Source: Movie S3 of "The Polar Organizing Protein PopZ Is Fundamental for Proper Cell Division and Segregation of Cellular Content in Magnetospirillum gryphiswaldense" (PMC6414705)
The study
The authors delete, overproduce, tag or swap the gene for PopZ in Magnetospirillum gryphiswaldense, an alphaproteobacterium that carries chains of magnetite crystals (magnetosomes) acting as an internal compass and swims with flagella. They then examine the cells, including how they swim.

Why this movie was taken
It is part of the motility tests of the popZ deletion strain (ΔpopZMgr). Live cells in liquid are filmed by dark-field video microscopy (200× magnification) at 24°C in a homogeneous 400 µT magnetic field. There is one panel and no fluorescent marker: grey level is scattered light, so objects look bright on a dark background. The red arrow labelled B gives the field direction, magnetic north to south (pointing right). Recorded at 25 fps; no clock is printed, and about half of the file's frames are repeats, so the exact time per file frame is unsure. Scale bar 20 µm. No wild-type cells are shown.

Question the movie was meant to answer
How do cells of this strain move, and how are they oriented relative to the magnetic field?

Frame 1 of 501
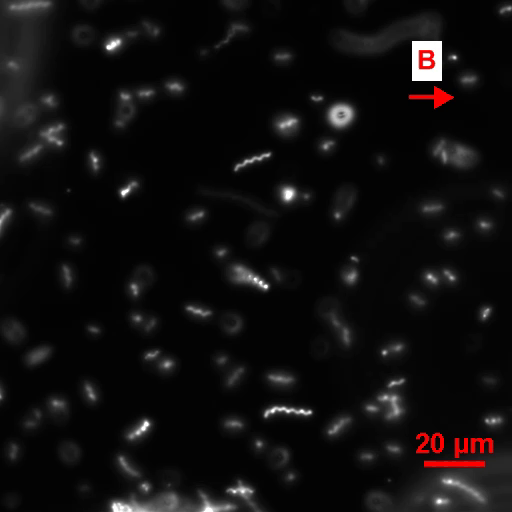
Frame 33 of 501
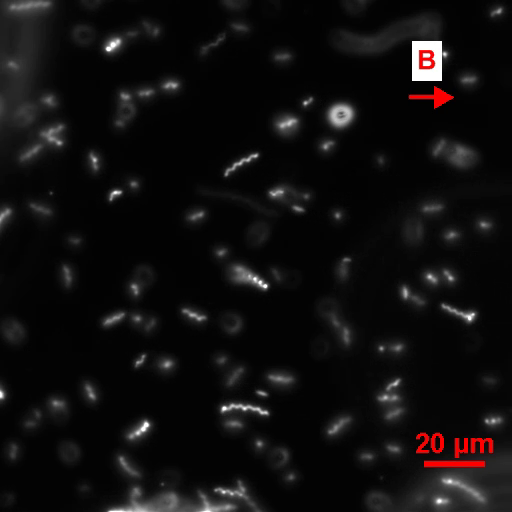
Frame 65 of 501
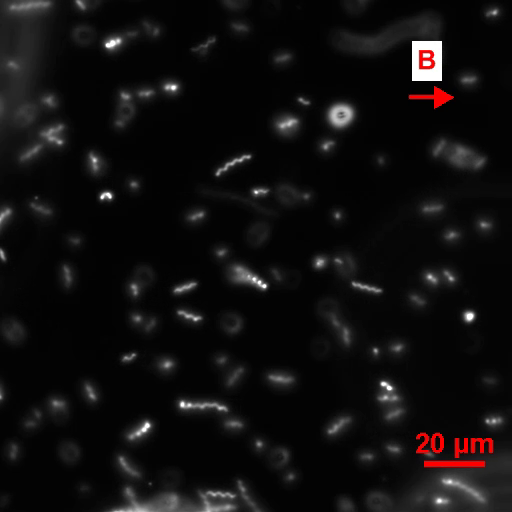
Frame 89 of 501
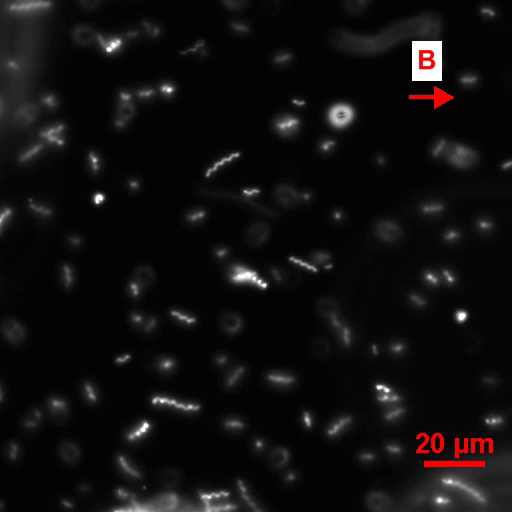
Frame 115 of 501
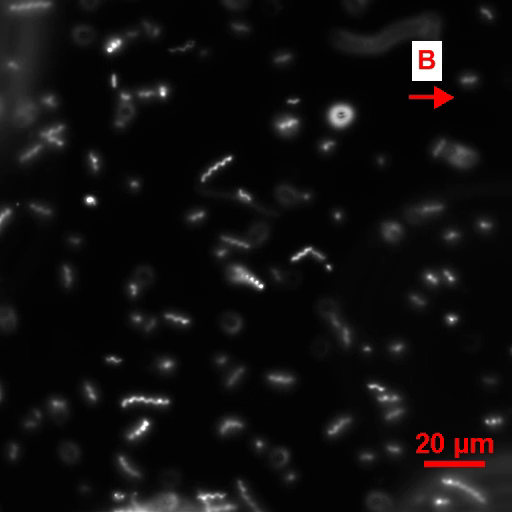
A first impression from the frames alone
A tiny body travels upfield, turns back downfield against the drift after meeting the beaded cell, then goes upfield again. In the close-ups a tiny body moves upfield to the beaded cell by about frame 301. It appears on the tip's other side by 329, works back downfield until about 386-401, then moves upfield again to the end. Its upfield pace before contact looks faster than that of another small drifting body nearby, and the downfield leg opposes the general drift. Inference: it may be a weakly motile very short cell that changed swimming direction twice, although the notes found no reversals among long runners. Established: faulty division-site placement can give minicells, but motility here is a guess. Its identity through the overlap (about 301-329) is not certain.

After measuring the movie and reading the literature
Drifting short cell briefly moves against flow
One very short cell carried along by slow flow touches a long, apparently stuck cell, passes under or over it, moves against the flow for about 75 frames, then drifts with the flow again; whether it swam or was pushed cannot be told from this single event.

This is one event in one cell, and its cause could not be tested: there are no passive beads, no stains and no second example.

The popZ mutant sheds very short cells, and one short body can be followed for nearly the whole movie. At about 2.3-2.9 µm including blur it may be a minicell or just a short cell; mutant lengths reach down to about 1 µm.

The path the first reader described is real. The body touches the beaded cell at frames 296-304, shows as an extra bright spot between the beads, and leaves on the lower side at 314-318, with no second body in view.

Measuring drift changes its meaning. Control track pieces (24, from only about 12 separate bodies, and selected for leftward motion) average 0.28 px per frame leftward. The body moves left at 0.32 before contact and 0.28 after frame 400. The first and last legs are drift, and its pace before contact was ordinary.

The middle leg stands out. From frame 317 to 393 it moves right at 0.28 px per frame, while no control piece does so over 75 frames. A scan not preselected for leftward motion found no like reversal in a clear, in-focus drifting body. Relative to the liquid the leg is about 4.5 µm/s if frames are 1/25 s apart, which is unsure.

Two causes are equally likely. One is weak swimming: the cell lay near its path, and the leg ended as it swung broadside. Against this, it moved fast at frame 321 while nearly end-on, it slowed with distance from the beaded cell, and similar alignment occurred earlier without propulsion. The other is pushing by the beaded cell: speed falls with distance from its tip. Against this, there was no push when the body drifted back, so a steady jet is out, and the tip shows no beating. The beaded cell was shortening in projection, so a jet could have turned. Passing swimmers also disturb the body, as at frames 80-100, but none was beside it at its fastest.

The paper passages and motility figures I read do not mention this event. The nearest paper I opened reports M. gryphiswaldense reversing, creeping at about 5 µm/s and stopping. Motile E. coli minicells and particle entrainment by swimmers are also known. What remains new is a single unexplained sequence, so interest is low.

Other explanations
1. Flow or flagellar pushing by the beaded cell (about 40%, equal to the lead). For: approach residual grows at frames 289-297, exit past the tip, outward speed falls with distance. Against: no outward push on the way back at 20-36 px from the tip, which rules out a steady jet; tip jitter is only 0.1-0.5 px, so no sign of beating. The beaded cell's projected length fell from about 32 to 19 px, so its jet could have turned; untested. Tip positions from checks differ by about 5 px, so distances are approximate.
2. Passing swimmers or collision (about 12%). For: swimmers close at frames 80-100 and 374-389, and the first stalls the body. Against: none beside it at 321-345, when it moves fastest.
3. Change of depth into another flow layer (about 5%). Against: it stays in focus, and concurrent drifting tracks stay leftward (17 of 17 in frames 317-393, though selected for leftward mean).
4. Identity swap in the overlap (under 5%). Against: checks.
5. Brownian motion alone (under 1%): a check, with the selection caveat.

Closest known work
Nearest: PMC6817740 (passages opened): M. gryphiswaldense cells occasionally reverse with a sudden drop in speed, one going from up to 50 to about 5 µm/s, and slow to a full stop. Same: species, a slow mode near 5 µm/s, stopping. Differs: normal cells in a channel, no contact. What is left as new is only the sequence of contact, slow leg and drift in one very short popZ-mutant cell, seen once with its cause untested.
PMC12203475 (passages opened): engineered E. coli minicells swim and show chemotaxis. Differs: species, engineered, no contact event.
PMC4992151 (passages opened): passive 1 µm beads make rare jumps averaging 12.6 µm by close entrainment by swimming Chlamydomonas. Differs: large free-swimming alga, not an attached bacterium.
PMC12462955 (listing only): motile E. coli minicell swimmers.
PMC6414705 (source, passages opened): minicells and mixed motility, not this event.

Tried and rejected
Automatic tracking through the overlap latched onto the beaded cell's tip, so the body was re-seeded at frame 321 and identity judged by eye. A steady jet was tested by outward speed at equal distance out and back, and rejected as steady. Repeats and splices: no exact repeats; field-wide jumps occur about every 50 frames, including 300-301 at contact, and near 157-159 and 256-264, but none among the largest falls at the exit or at 317-321. The 300-301 jump cannot make a leg of 75 frames. A check scanned for other slow rightward tracks. The contact coincides roughly with the start of the beaded cell's shortening, but another filament also turns end-on later in the supplied frames, so no cause is claimed. Searches in checks gave nothing closer; a keyword read of PMC12442639 found no match.

